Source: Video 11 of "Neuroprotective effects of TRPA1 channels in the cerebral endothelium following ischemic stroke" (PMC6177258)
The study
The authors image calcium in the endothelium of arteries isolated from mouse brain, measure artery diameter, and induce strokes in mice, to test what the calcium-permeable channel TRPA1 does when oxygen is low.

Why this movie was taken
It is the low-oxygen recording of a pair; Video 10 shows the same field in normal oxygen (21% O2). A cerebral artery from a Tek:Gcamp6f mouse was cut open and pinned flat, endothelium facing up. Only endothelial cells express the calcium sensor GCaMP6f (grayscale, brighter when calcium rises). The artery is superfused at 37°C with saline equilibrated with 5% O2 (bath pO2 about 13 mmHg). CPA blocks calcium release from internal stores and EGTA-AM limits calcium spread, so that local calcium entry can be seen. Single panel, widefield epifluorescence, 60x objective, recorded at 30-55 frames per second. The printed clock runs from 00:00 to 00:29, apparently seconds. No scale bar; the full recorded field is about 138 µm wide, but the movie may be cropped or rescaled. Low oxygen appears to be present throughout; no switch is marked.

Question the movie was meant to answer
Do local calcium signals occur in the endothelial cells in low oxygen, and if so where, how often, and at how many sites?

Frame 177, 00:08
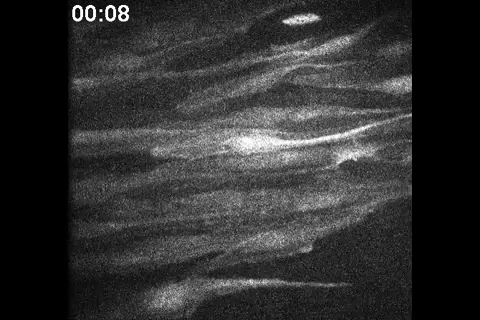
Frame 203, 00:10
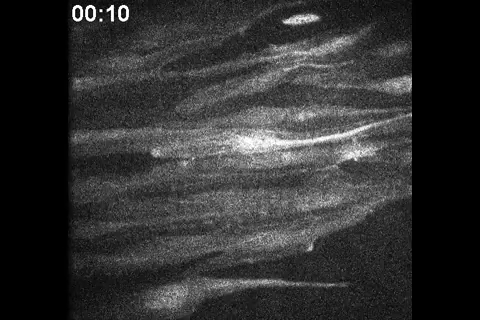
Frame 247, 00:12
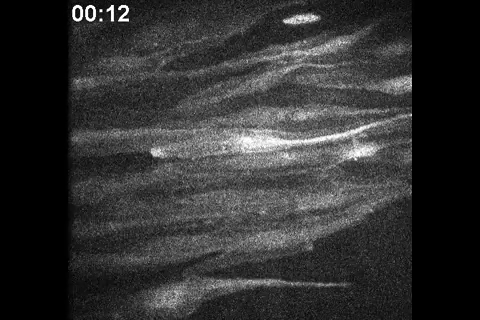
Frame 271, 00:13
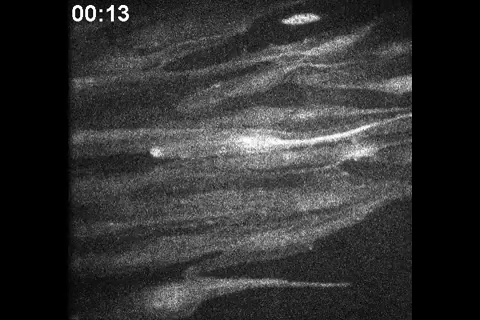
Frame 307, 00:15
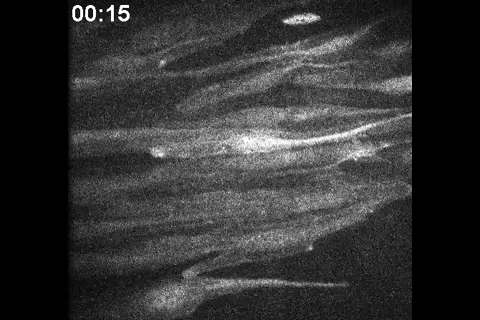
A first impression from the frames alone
Long-lasting sites turn on one after another during the recording, possibly driven by the imaging light. Seen: seconds-long raised states begin at the gap cluster near 00:08, the left tip near 00:10, the notched cell's left end near 00:14 and the right border near 00:20. Except for a short raised state at the gap cluster, the first seconds show mainly brief events. Known: TRPA1 can be activated by reactive oxygen species, including those produced by light. Inference: if exposure begins with the movie, blue excitation could add oxidant to the effect of low oxygen and progressively recruit persistent sites. The long normoxic site would fit this too. Four onsets are few, the gap and notched sites later go through lulls, and chance ordering is possible.

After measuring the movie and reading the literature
Four late calcium sites, but no clear build-up
Four spots in brain-artery lining cells do enter seconds-long raised calcium states one after another, but other spots fade over the same half minute, no significant net build-up was found, and whether imaging light plays any part was not testable.

Whether imaging light recruits lasting calcium sites cannot be tested with these movies, because light dose was never varied. What can be tested is whether long-active sites accumulate.

The four sites named by the first reader are real (4 of 4). After registration, the gap cluster rises from about 8 s, the left tip from 10 s, the notched cell's end from 12-13 s, and the right border settles high from 20 s. They exceed their surround by 27-57% at peak, well above noise. Two of the four later lapse.

The start of the movie is not mainly brief events. Of 28 blind-detected sites with episodes over 2 s, 10 were already active at time zero; the average number active was 8.0 in the first ten seconds and 7.1 in the last ten. Eight locally corrected counts showed no significant trend (p 0.21-0.91). Two results lean the other way: episodes over 5 s rose from 3.8 to 6.2 active sites (p=0.21), and one uncorrected count rose strongly, though this vanished with local correction. When late sites were added artificially, four were detected in 6 of 6 runs but two in none, so a small gain could be missed.

Of three other movies, one, Video 5 in normal oxygen, shows a net rise in most counts. Video 10, the normoxic partner, and Video 6, with 4-HNE, are mostly flat or falling. These movies differ in treatment and are single recordings. Video 10 has one site that turns on at 10 s and lasts to the end; it is quiet in Video 11.

The simplest account is that sites start and stop independently, some staying active for seconds, and four late starts look like a sequence when picked out. That they are calcium entry through TRPA1 is inferred from the paper's blocker data in other fields, not shown here. Some edge sites could also include slow shape change.

The source paper reports more active sites in low oxygen, blocked by A967079, PEG-SOD and mitoTEMPO but not by apocynin or extracellular SOD. Its durations are plotted only to 0.8 s, and the opened figures do not follow site number over time. Light with a photosensitiser can activate TRPA1 in transfected cells, and seconds-long endothelial events are known in carotid artery. What remains is an unplotted detail of this recording, not evidence for a light effect.

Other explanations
(1) Light dose recruiting sites: about 10%. For: TRPA1 is oxidant-sensitive; Video 5 rises; Video 11 leans upward for long episodes, not significantly. Against: no significant net rise in corrected Video 11 counts, flat or falling counts in Videos 10 and 6, early sites switching off, and the Video 10 long site not carrying over. If Video 10 was taken first (assumed, not stated), the field had already been lit when the four sites were still off. Light intensity and intervals are not in the Methods passage.
(2) Continuing hypoxia: about 8%. For: DHE rises over minutes in hypoxia (Fig 4A). Against: wrong time scale, and no significant trend in 30 s; it does not explain the normoxic rise in Video 5.
(3) Focus, drift or slow regional brightness: about 6% for the four sites, but the likely cause of the uncorrected rise. Sharpness varied by up to 20% and mean brightness dipped from 54 to 50 and recovered. The four sites exceed their surround.
(4) Slow movement or blebbing of cell edges: about 6%. The sites lie at cell edges and a one-colour sensor cannot fully separate shape from calcium.

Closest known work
Nearest: PMC6177258 (opened, source). Same movie; more active sites in hypoxia than normoxia. Different: no order within a recording, no light effect.
PMC12786046 (opened passages): UVA plus photosensitising drugs activates TRPA1 through ROS in transfected cells. Different: UVA, added drugs, no endothelium.
PMC7139994 (opened passages): carotid endothelial events, median basal duration 1.25 s in wild type and 4.25 s in TRPV4 knockout, so seconds-long events are known in endothelium. Different: no store block, nothing on order or light.
Abstracts only: PMC4971503, PMC8718804, PMC12090271, PMC3765507.
Left as new: only that seconds-long site states occur in this store-blocked recording, which the paper's plotted durations omit; light recruitment is not established.

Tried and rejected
Not possible here: dose, dark-interval, antioxidant and reversed-order tests. Tried: ten counts of long-active sites per movie at different thresholds, durations and background corrections, with no multiple-test correction; added-site controls (18, 35); carry-over of one site between paired recordings (19, 27). Results against: uncorrected rise in Video 11 (p<0.001), upward lean at 5 s (p=0.21), rise in Video 5. Significant falls were also found: Video 10 in two counts (p about 0.016), Video 6 in the uncorrected count (p<0.001) and one corrected count (p=0.025); Video 6 gave a slightly positive slope in a check (p=0.69). This spread shows that a 30 s count can drift either way. No identical consecutive kept frames. Only every second frame was available; the shift test treats sites as independent. Literature searches: checks.

